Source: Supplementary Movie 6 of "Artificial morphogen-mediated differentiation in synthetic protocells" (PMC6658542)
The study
The authors use acoustic standing waves to form square arrays of coacervate micro-droplets, made from the polycation PDDA and ATP, as membrane-free, cell-free protocell models. They then expose the arrays to chemicals used as artificial morphogens and film the droplets. No living cells are present.

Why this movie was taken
It is the single-gradient experiment with POM (sodium phosphotungstate), a polyanion that binds PDDA at the droplet surface. The droplets start alike (about 68 µm mean diameter, 110 µm centre to centre) and adhere to a PEGylated glass base. With the sound field off, POM (50 µL, 12.5 mM; 0.625 mM once evenly mixed) is injected, without stirring, at one edge of the chamber, to the left of the view. The observation window is about 10 mm from the injection point, and POM typically takes 2-5 min to reach it. Single-panel greyscale optical microscopy, with no fluorescent marker. No clock or scale bar is visible in the frames checked; the frame interval is not known.

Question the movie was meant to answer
Do the droplets change after POM is added at one side, and if so how, when and where in the array?

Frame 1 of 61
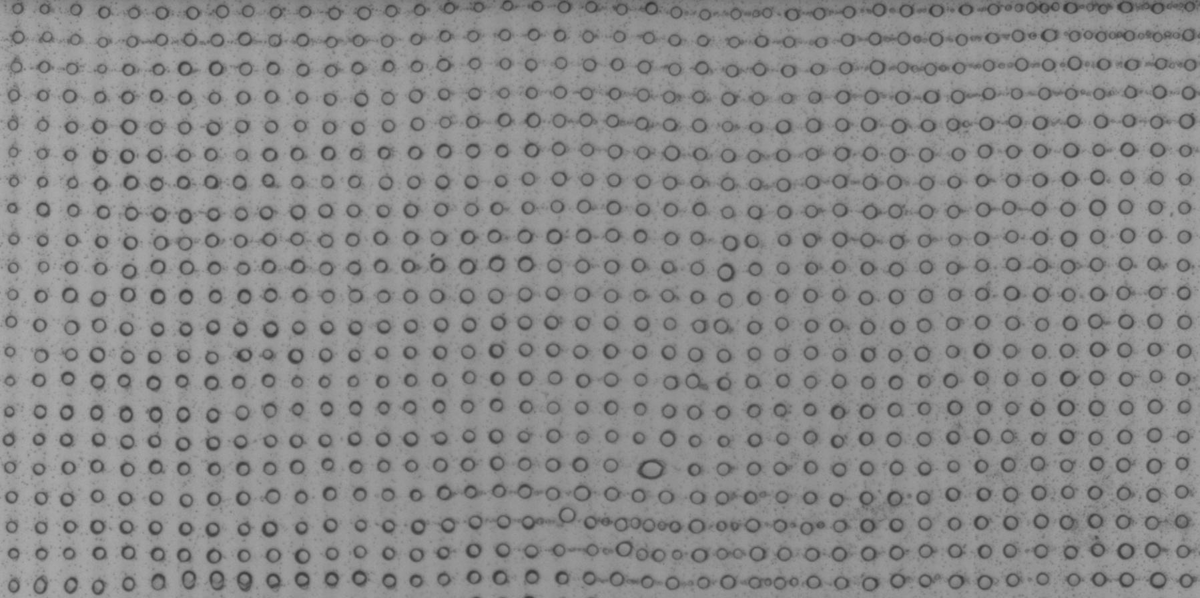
These protocells are membrane-free liquid droplets, formed because the polycation PDDA and the multiply charged anion ATP attract each other and condense into a polymer-rich phase. With no lipid boundary, small solutes and ions can exchange directly with the surrounding water. The acoustic standing wave gathered coacervate at its nodes, where small droplets coalesced into one larger droplet per site, and adhesion to the glass now holds them in place without sound.

The experiment probes whether a chemical spreading from one side can make identical protocells differ according to position, as a morphogen does in tissue. POM should compete with ATP for PDDA. In related coacervates it builds a POM/PDDA skin, and the osmotic imbalance that follows draws in water and opens a lumen [PMC6941959].

At present the population looks unreacted: droplets near the POM source and far from it alike show a single smooth refractive rim around a featureless interior, with no inner compartment. They are not quite identical, because the two columns nearest the source hold droplets roughly 10-20% smaller in diameter. Rounded outlines fit a fluid shaped by interfacial tension. Coalescence was imperfect in places, leaving an oversized oval droplet, probably a merger, and strings of small droplets between sites near the upper and lower edges. A smooth interior does not show that POM is absent: it could already be binding at the surface, since droplets in the same study's uniform-POM movies stay smooth inside for a while before vacuoles appear.

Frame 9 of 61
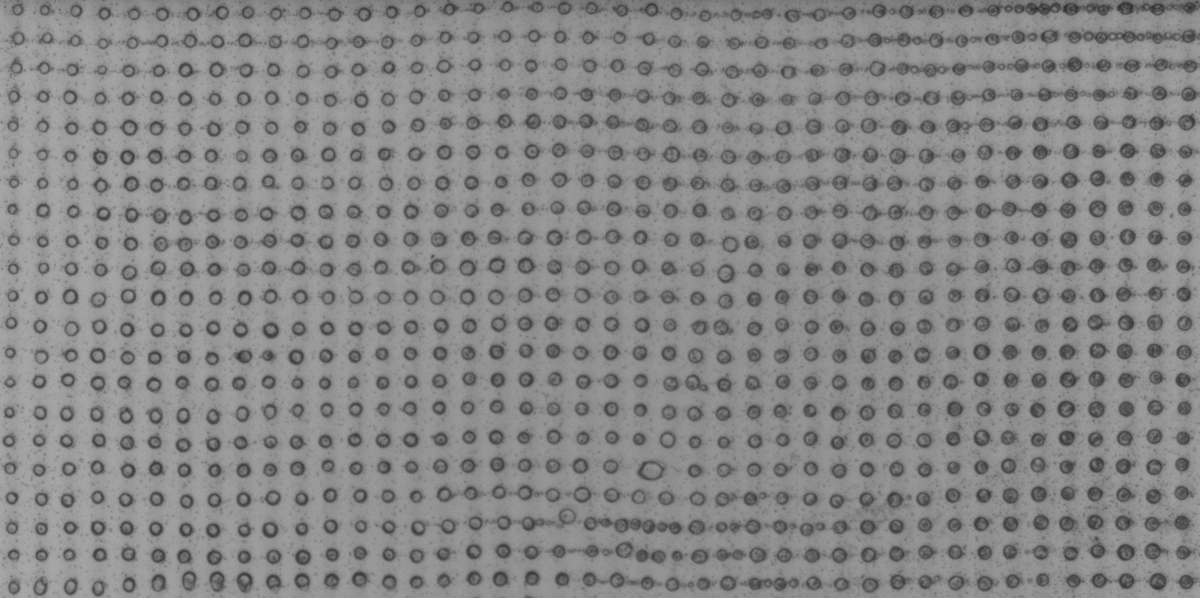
The droplets have begun to react, and the response is graded. Those at the right end first gained small dark marks inside their rims around frames 5-8, then filled with coarse, mottled texture. By frame 9 mottling reaches about mid-array, and sparse dark marks are starting in some droplets beyond it. The leftmost droplets remain mostly clear.

The side farthest from the POM source therefore reacts first, which a simple rule of 'POM arrives, droplet changes' would not predict. A likely reason is dose. POM probably reached the left droplets first and at higher concentration, so they may build a denser POM/PDDA skin in saltier water, which would slow water entry. In the same study's uniform bath at 20 mM POM, a skin wrinkles within a few frames but vacuoles are held back for a large part of the movie. POM itself is invisible here, so flow around the chamber remains possible.

The mottling is probably internal phase separation: POM displacing ATP from PDDA would unbalance the droplet and nucleate watery vacuoles that scatter light. Closer views of the same droplets in uniform POM show dark specks followed by distinct round vacuoles, which favours this over surface deposits. No clear single lumen is visible yet.

Outlines and lattice positions barely change, so the droplets are reorganizing in place rather than fusing or dissolving. The oversized oval and some other large mid-array droplets still look clear among marked neighbours, perhaps because they have less surface per volume.

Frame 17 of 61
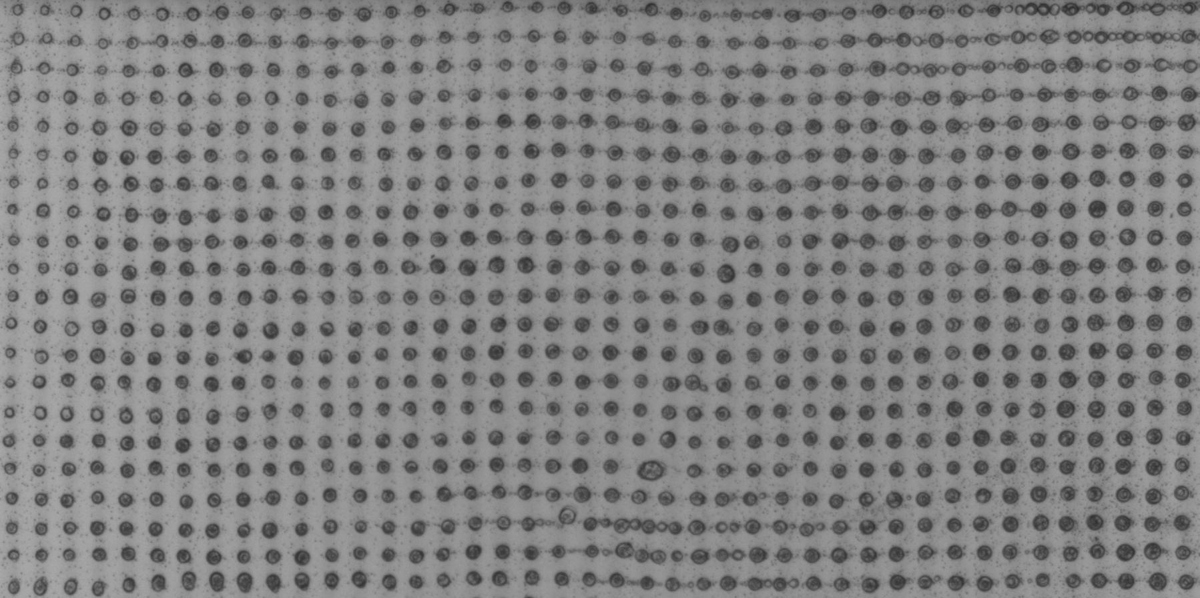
The reaction has now swept almost the whole array, so the population differs less in whether it has responded than in how far it has gone. The mottling crossed the middle of the array quickly, mostly by frame 13, then kept moving left. Only the leftmost columns still show fairly open interiors, many with just small dark marks.

At the right end, where the response began, many droplets now show a paler inner disc inside a dark ring. This suggests that scattered watery domains are merging into a central compartment, with POM/PDDA-rich material toward the outside. A true lumen can't be confirmed without a dye.

Size also affects timing. Tiny droplets in the strings at the upper right already look pale inside, whereas the oversized oval and other large mid-array droplets only now turn mottled. They were delayed, not resistant, as expected if POM enters through the surface. Outlines and positions still hold, perhaps helped by a stiffening skin as well as adhesion.

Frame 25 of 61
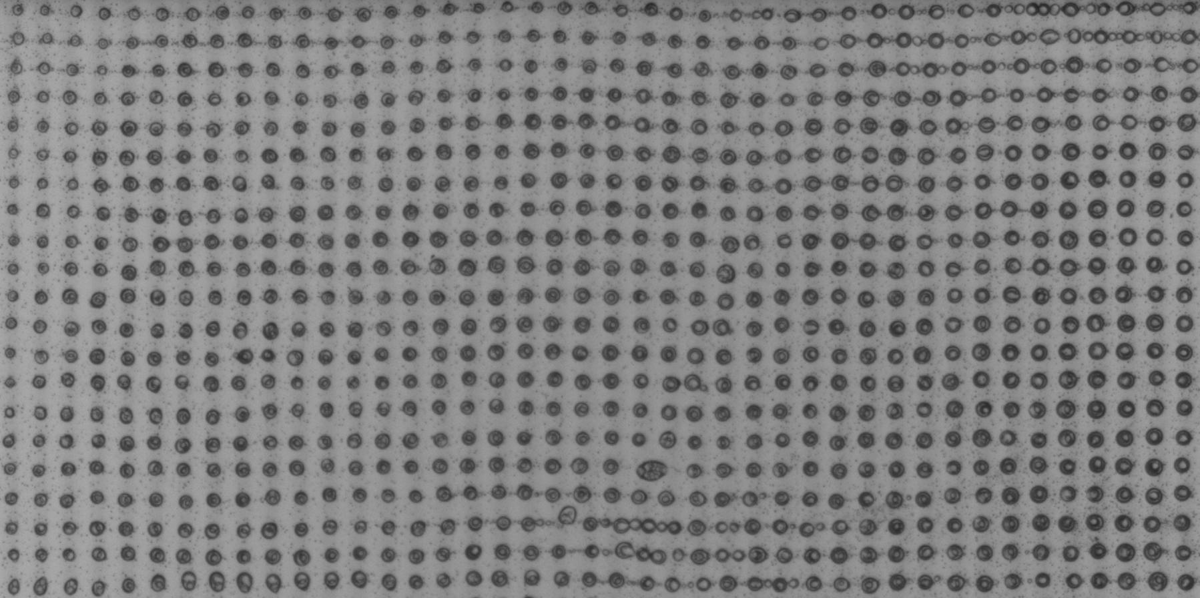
The protocells at the right end are moving into a second stage, from a mottled interior to a single pale compartment inside a thick dark ring. The outermost column clears first, around frames 18-21, and by frame 25 most droplets in the right third have opened. Many pass through several pale patches or an off-centre one, which supports the earlier idea that small watery vacuoles coalesce, lowering their interfacial area. The dark ring is probably PDDA-rich coacervate pressed outward beneath a POM/PDDA skin, the layering known from related POM vesicles [PMC6941959]. The pale centre could be partly a lens effect, but its stepwise appearance favours a real lumen.

This second change follows the same right-to-left order as the first. Mid-array droplets are mostly still mottled, and the leftmost are less advanced, so position now reads out as stage. Tiny droplets at the upper right are open rings, whereas the oversized oval is still crowded with separate pale domains, consistent with longer distances for exchange and merging.

The opening comes with modest, graded swelling. Since frame 1, outer diameter has risen by about 13% at the right end, 7% at mid-array and little in the leftmost columns. Water therefore seems to be entering the droplets that have advanced furthest, while they stay round.

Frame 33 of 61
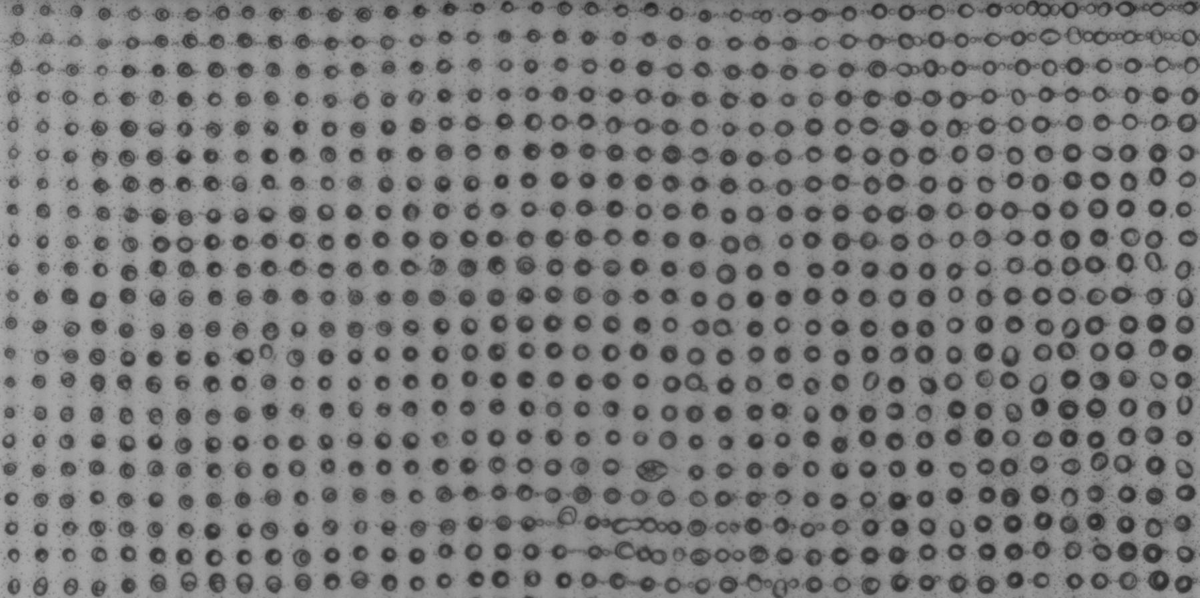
The protocells that responded first are entering a third stage, in which hollow droplets lose their round shape. From about frame 29, individual droplets in the right third turn oval or lopsided, often with a thinner wall and slightly off their lattice site, and by frame 33 many have done so among neighbours that remain round, thick-walled rings. A simple liquid drop would round up again, so lasting distortion suggests that POM/PDDA has made a semi-solid skin. Droplets at the right end were already swelling and are now almost 20% wider than at the start where still round, so water drawn into the lumen is probably stretching that skin unevenly. Weakening adhesion to the glass could also contribute.

Not every surface is sealed yet. In the lower string of crowded droplets at mid-array, two unequal neighbours that had been touching open into one peanut-shaped lumen around frames 25-33. The skin where they touched was probably thin or still fluid. The peanut does not round up, again fitting a stiff outer wall.

Meanwhile, lumen formation has moved through mid-array and into much of the left half, where many droplets show one small, often off-centre pale spot. The leftmost columns lag. One small left-side droplet touching a neighbour opened into a thin ring around frame 29, so local differences can override position.

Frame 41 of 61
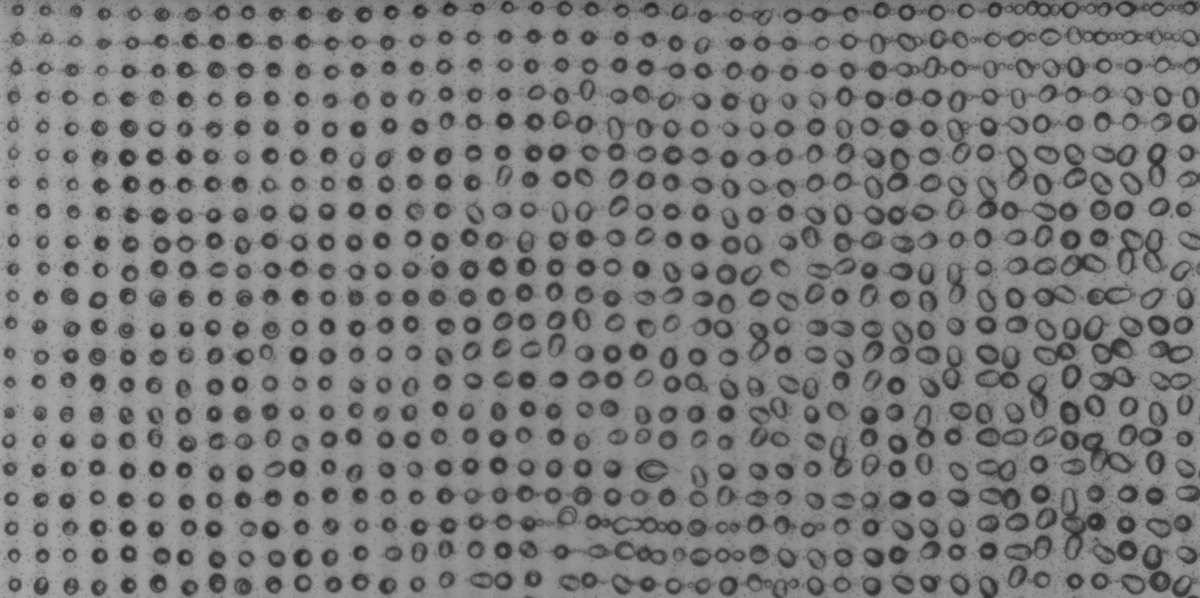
The hollow protocells are losing their shape across more and more of the array, as the third stage spreads from the right third, where roughly four in five are now clearly non-round, through mid-array and to scattered droplets in the left half. Individual vesicles go from a round, thick ring to an elongated, thin-walled one within a few frames and stay that way. Their long axes point in many directions, which argues against a common flow or force and for local weak spots in each POM/PDDA wall. In the same study's uniform 1 mM POM bath, where there is no gradient, such balloon shapes also point every way. Water probably enters osmotically and the more compliant parts of the wall yield. At the right end, some vesicles now reach and touch neighbours, continuing the swelling seen there since lumens opened.

The oversized oval supports vacuole merging: its separate domains open into one lumen by about frame 38, with only thin internal lines remaining. The leftmost columns are still mostly round with small lumens, so position still reads out as stage.

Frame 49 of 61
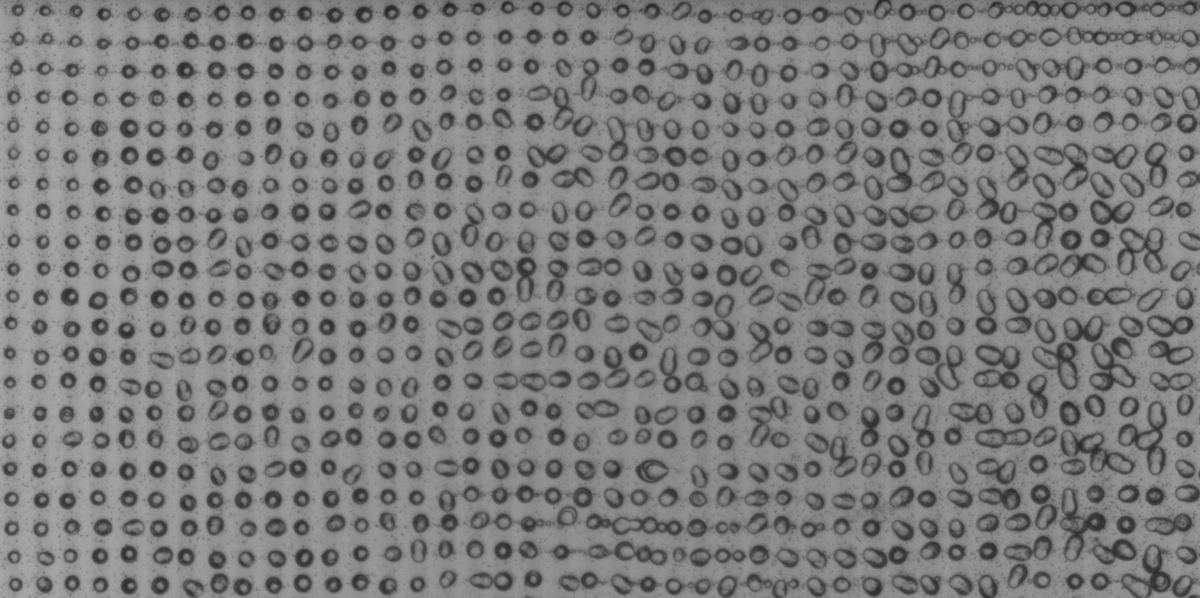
The third stage now reaches well into the left half: many vesicles there lose their round shape, most abruptly around frames 42-46. The right third is not idle at first. It keeps converting and lengthening until about frame 45, making more contacts between vesicles, and only then changes little. Each conversion is local. One left-side droplet goes from a thick, round ring to a long pear-shaped vesicle over about four frames, while some neighbours stay round. Such lopsided shapes fit a wall that gives way at one weak spot as water enters, with POM/PDDA material spread thinner as the surface grows. That mechanism remains inferred.

Several left-side droplets that still had nested internal boundaries at frame 41 have resolved into one pale lumen in a dark ring by about frame 45, so vacuole merging is still finishing there.

Size may set a limit too. Tiny early responders at the upper right mostly remain round, perhaps because wall tension at a given pressure falls with radius. The leftmost columns also hold smaller droplets, so their roundness may not reflect delay alone, as I had implied. Their lateness is a separate matter: small droplets elsewhere opened early, so small size does not explain it.

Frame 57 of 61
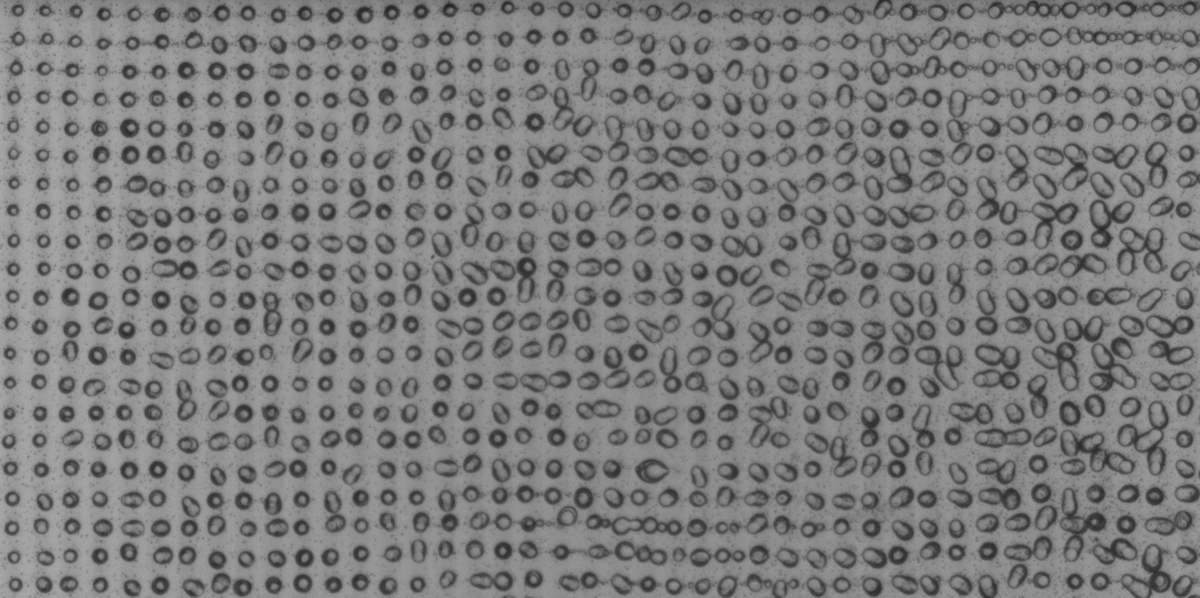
The last part of the array is now joining the third stage, while the early-responding right third is nearly static, so the distorted vesicles there hold their shapes as expected of a semi-solid POM/PDDA skin. Conversions now occur mainly from about the third to the tenth column from the left. Three thick rings stacked in the fifth column turn oval within a few frames of each other, around frames 52-54, and a third-column droplet elongates by about frame 53. These late changes in ordinary-sized droplets support delay as one reason for the left side's roundness. Most of the smallest vesicles in the two outermost columns still stay round, so a size limit remains possible there.

One left-side vesicle lengthens until it meets its neighbour without visibly fusing, unlike the droplets' earlier liquid behaviour.

A few mid-array stragglers also give way, while some thick-walled rings beside them remain round. Position sets the approximate timing, but differences between individual walls probably decide which droplets yield.

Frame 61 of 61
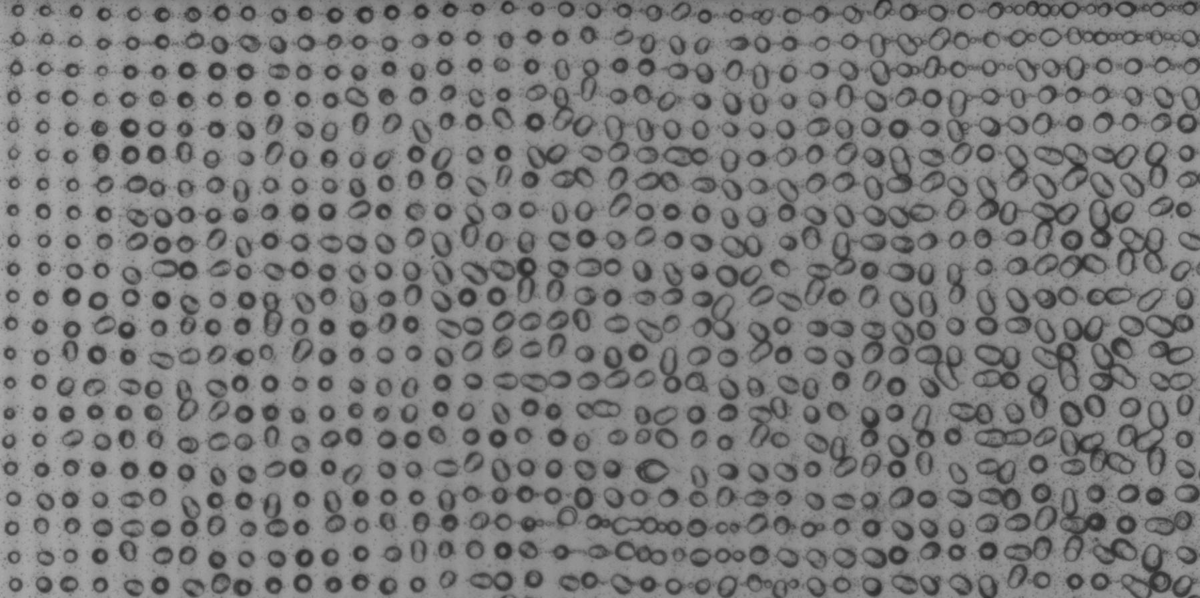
The protocell population is close to settling, with only a few walls still yielding. Over these four frames, a few left-side vesicles lengthen slightly, including a third-column ring that becomes more oval and a fourth-column vesicle that stretches further. A ring near the top, about a third of the way across, also turns oval. Most others, including nearly the whole right third, hold their shape and contacts without visible fusion.

The slowdown probably means that the osmotic imbalance is fading, or that the remaining POM/PDDA walls are thick enough to resist it. The frames can't separate these, and slow change may continue after the movie ends.

A graded pattern persists: nearly nine in ten vesicles are distorted in the right third, about half in much of the left half, and very few in the two leftmost columns. The two end forms match the same study's uniform baths, where 2 mM POM gives round vesicles and 1 mM gives balloons. The left droplets, nearest the source, therefore probably met more POM, and droplets downstream met less because those upstream had bound some. A related gradient also left compact vesicles near the injection point and swollen ones farther away [PMC6941959]. Alike droplets thus acquired different final forms according to position, although droplet size and individual wall differences also contribute.

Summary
The protocells begin as liquid PDDA/ATP droplets held together by opposite charges, with no membrane. POM, a polyanion, probably displaces ATP from PDDA, building a POM/PDDA skin while watery vacuoles form inside. At frame 1 all droplets are clear and mostly round. By frame 9 mottling has appeared at the right end and spread to about mid-array, and by frame 17 it has reached nearly all of the array. Vacuoles then appear to merge into one pale lumen inside a dark ring, first at the right (frames 18-25), then through mid-array and much of the left half by frame 33. Opening comes with swelling: by frame 25 diameters have grown about 13% at the right end and little in the leftmost columns. From about frame 29, hollow vesicles become oval or elongated in the same order, with late conversions in about the third to tenth columns from the left by frames 49-57. They stay distorted and mostly touch without fusing, as expected of a semi-solid wall stretched by osmotic water entry; one crowded pair at mid-array did join lumens earlier, around frames 25-33. Change has nearly stopped by frame 61. The frame interval is unknown, so these stages cannot be converted to minutes.

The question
Yes, the droplets change: from clear, to mottled, to hollow, to distorted. Each stage moves from right to left, seen in frames 9 and 17 (mottling), 25 and 33 (lumens) and 33-61 (distortion). At frame 61 nearly nine in ten vesicles are distorted in the right third, about half in much of the left half and very few in the two leftmost columns, so position sets timing and form. The movie answers how and where clearly, but when only in frame order. The wave runs toward the stated source, not away from it. The likeliest reading is that more POM near the source makes a denser skin in saltier water, which slows water entry and keeps vesicles round, while droplets farther away meet less POM and balloon. The same study's uniform baths fit this: 2 mM POM gives round vesicles, 1 mM gives balloons, and 20 mM delays vacuoles. A related POM gradient also left compact vesicles near the injection point and swollen ones farther off [PMC6941959]. POM is invisible here, so the local dose is inferred, and flow around the chamber could also shape the order.

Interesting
Neighbours at similar positions diverge: some elongate within about four frames while others stay round (frames 42-49). Abrupt, lopsided conversion in all directions suggests walls yielding at local weak spots; balloons point every way in uniform POM too, so the gradient does not steer them. I am confident of the divergence, less of the cause. Labelled PDDA, with osmolarity varied outside, would test whether wall thickness and water entry predict yielding.

Size appears to matter, but modestly. Tiny droplets at the upper right hollow early and mostly stay round, while the oversized oval mottles late and opens by about frame 38. Among ordinary droplets, larger ones mottle somewhat later in the right half, with no such link in the left half. The leftmost droplets are smaller yet respond last, so size cannot explain their delay, though lower wall tension at small radius could protect their shape. Mixed sizes under uniform POM would separate these.

The final gradient may be partly delay. Left-side vesicles were still converting at frames 57-61, although the match to the uniform baths favours a lasting, dose-set difference. Longer filming, POM washout at set times and a direct measure of POM along the chamber would distinguish these.

